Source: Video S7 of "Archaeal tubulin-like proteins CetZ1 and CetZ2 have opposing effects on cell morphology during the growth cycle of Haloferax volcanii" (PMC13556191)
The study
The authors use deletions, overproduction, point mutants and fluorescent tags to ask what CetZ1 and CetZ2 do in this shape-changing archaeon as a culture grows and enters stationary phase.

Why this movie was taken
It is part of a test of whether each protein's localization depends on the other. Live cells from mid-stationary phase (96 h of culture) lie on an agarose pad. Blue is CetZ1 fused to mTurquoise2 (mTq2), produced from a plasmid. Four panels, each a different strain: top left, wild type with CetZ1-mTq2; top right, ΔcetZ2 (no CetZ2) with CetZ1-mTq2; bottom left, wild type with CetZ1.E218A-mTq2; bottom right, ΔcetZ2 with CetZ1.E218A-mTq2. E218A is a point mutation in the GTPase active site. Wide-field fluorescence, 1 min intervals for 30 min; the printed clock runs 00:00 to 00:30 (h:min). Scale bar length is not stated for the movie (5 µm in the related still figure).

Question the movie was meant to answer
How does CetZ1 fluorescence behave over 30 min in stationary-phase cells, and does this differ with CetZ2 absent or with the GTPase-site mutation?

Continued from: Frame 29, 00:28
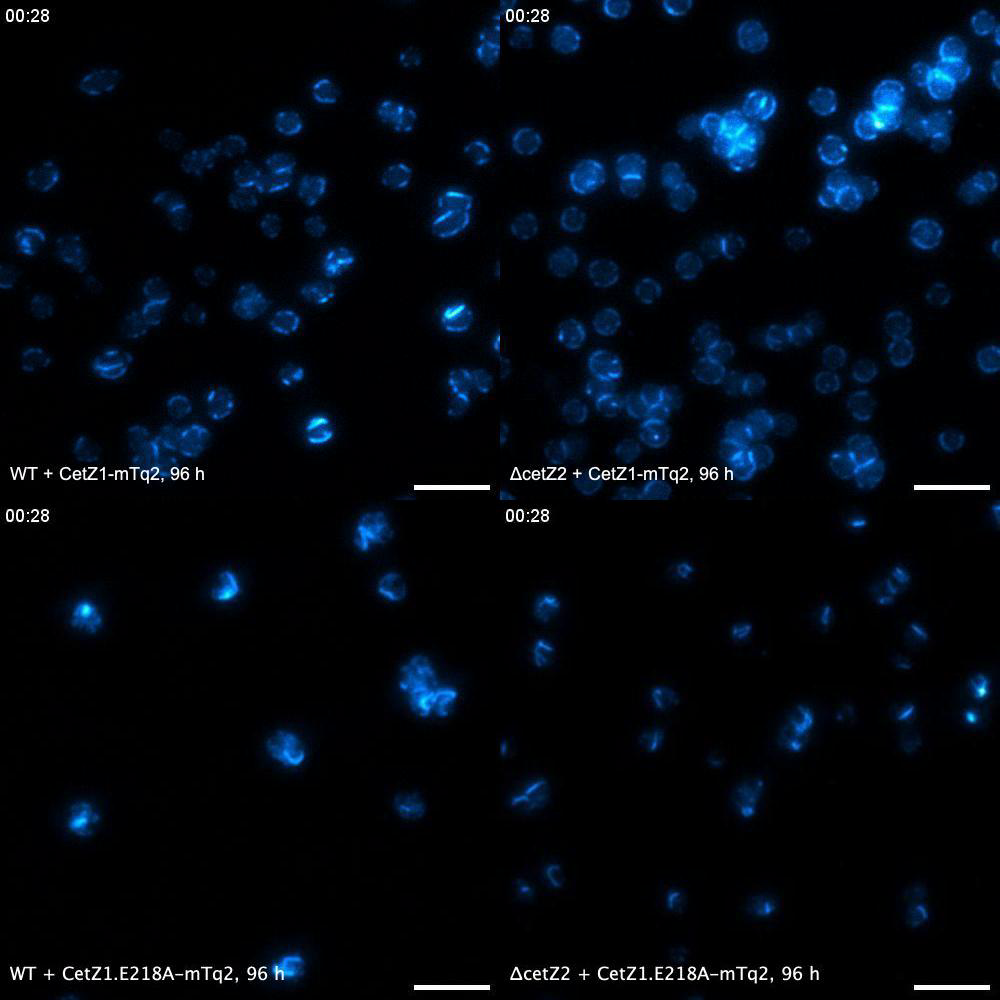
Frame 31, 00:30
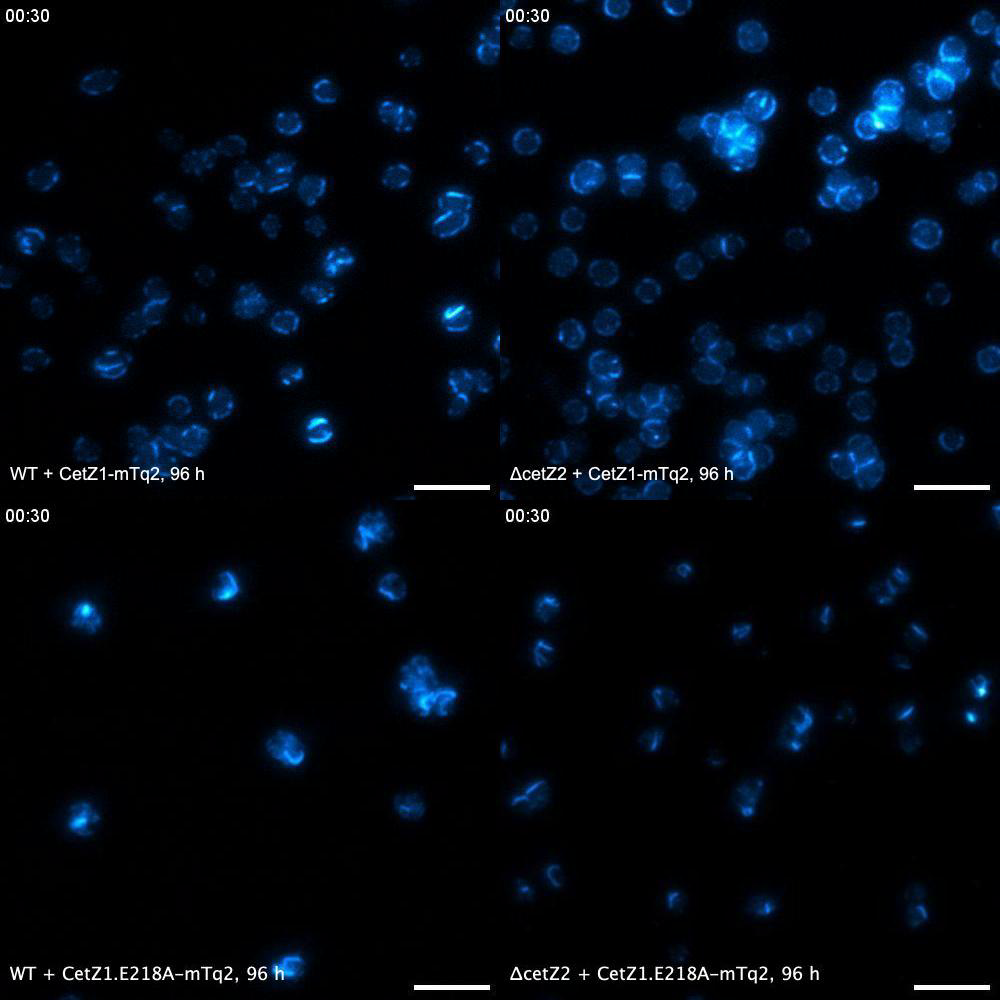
CetZ1 with a working GTPase site shows no new large change in the last two minutes; patches along the envelope still shift and the strongest wild-type bands and arcs hold. Without CetZ2, the chord in the upper clump is down to about 40% of its starting length, and the isolated round cell beside the upper clumps keeps a short stub whose brightness only fluctuates. Contact bands and rim arcs persist, so CetZ1 has changed place in these cells: straight rods dominated at the start, and envelope and contact signal dominates now.

E218A arcs, bars and clumps stay in place with or without CetZ2. These strains probably still make normal chromosomal CetZ1, so the mutant may also hold unmutated subunits in mixed polymers; the movie cannot show this. Over 30 min, visible remodelling depended on the GTPase site and did not require CetZ2, but the outcome differed between the two unmutated strains. Isolated unmutated cells stay round or oval and look slightly wider, by roughly 5-10%, which could be flattening on the pad or a small focus change. E218A signal rarely outlines the cell, so shape cannot be followed there.

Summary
CetZ1 subunits assemble with GTP, and hydrolysis is expected to loosen the polymer so subunits can leave. At 00:00, wild-type cells hold CetZ1 in envelope patches and some bands, while many ΔcetZ2 cells hold bright, straight rods over a weak rim.

ΔcetZ2 cells lose these rods one by one. Of 14 prominent rods followed, half are gone or reduced to a faint spot by 00:16, with most of the collapse between 00:08 and 00:13; by 00:30 the rest are shorter or fainter. Typical rods shorten at about 2-4% of a cell diameter per minute while their width stays the same, so subunits probably leave from the ends; a focus shift would widen them and bleaching would dim them together. Meanwhile rim arcs and bands at cell contacts strengthen, so CetZ1 changes place rather than simply disappearing.

Wild-type cells instead keep their strongest bands and gain structure: one cell builds a second arc whose signal nearly doubles, bars lengthen in a crowded group by 00:20, and another contact band breaks up. E218A arcs and bars keep their layout throughout in both backgrounds, as expected if hydrolysis drives turnover; without CetZ2 they dim evenly by about a fifth, probably from bleaching.

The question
The movie answers this partly. The mutation effect is clear: the CetZ1 pattern at 00:30 correlates with that at 00:00 at 0.98 (wild type) and 0.97 (ΔcetZ2) for E218A, but only 0.66 and 0.50 for unmutated CetZ1. CetZ1 can assemble and remodel without CetZ2, but the outcome differs: ΔcetZ2 rods are mostly lost while wild-type bands persist or grow. A role for CetZ2 in CetZ1 stability is suggested, not shown, with one field per strain, unequal cell numbers and probable untagged chromosomal CetZ1. Brightness also drifts across the ΔcetZ2 field, so shape changes are safer evidence than intensity. In the paper's Video S8, unmutated CetZ1 keeps remodelling in wild-type cells making extra CetZ2 but moves less in cells making the CetZ2 GTPase mutant E212A, which supports CetZ2 acting on CetZ1 assemblies.

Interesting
1. ΔcetZ2 rods disappear across many cells, mostly in the first 16 min. Transfer to the pad may change oxygen, nutrients or temperature and trigger disassembly that CetZ2 normally resists. I am confident of the loss and of its end-to-end shortening, not the cause. Test: image on pads of spent versus fresh medium, restore CetZ2, and measure rod length over time.

2. Contact bands form as rods vanish: in the touching pair near the upper clumps, the contact signal rises nearly threefold, mostly by 00:12, while the lower cell's outer rim stays flat. A fixed overlap of two rims cannot do this, so CetZ1 probably enriches at the contact or at an unfinished septum. Confidence is moderate; a focus change could add to it. Test: compare with a membrane dye and a division protein such as FtsZ1, measuring the contact-to-rim ratio.

3. Large bands persist in wild-type cells while patches shift and new arcs grow beside them. Bundling or anchoring may slow subunit loss, or subunits may exchange within a constant shape. I am fairly sure of the persistence and growth, unsure of the mechanism. Test: photobleach part of a band and compare recovery with E218A and with ΔcetZ2.

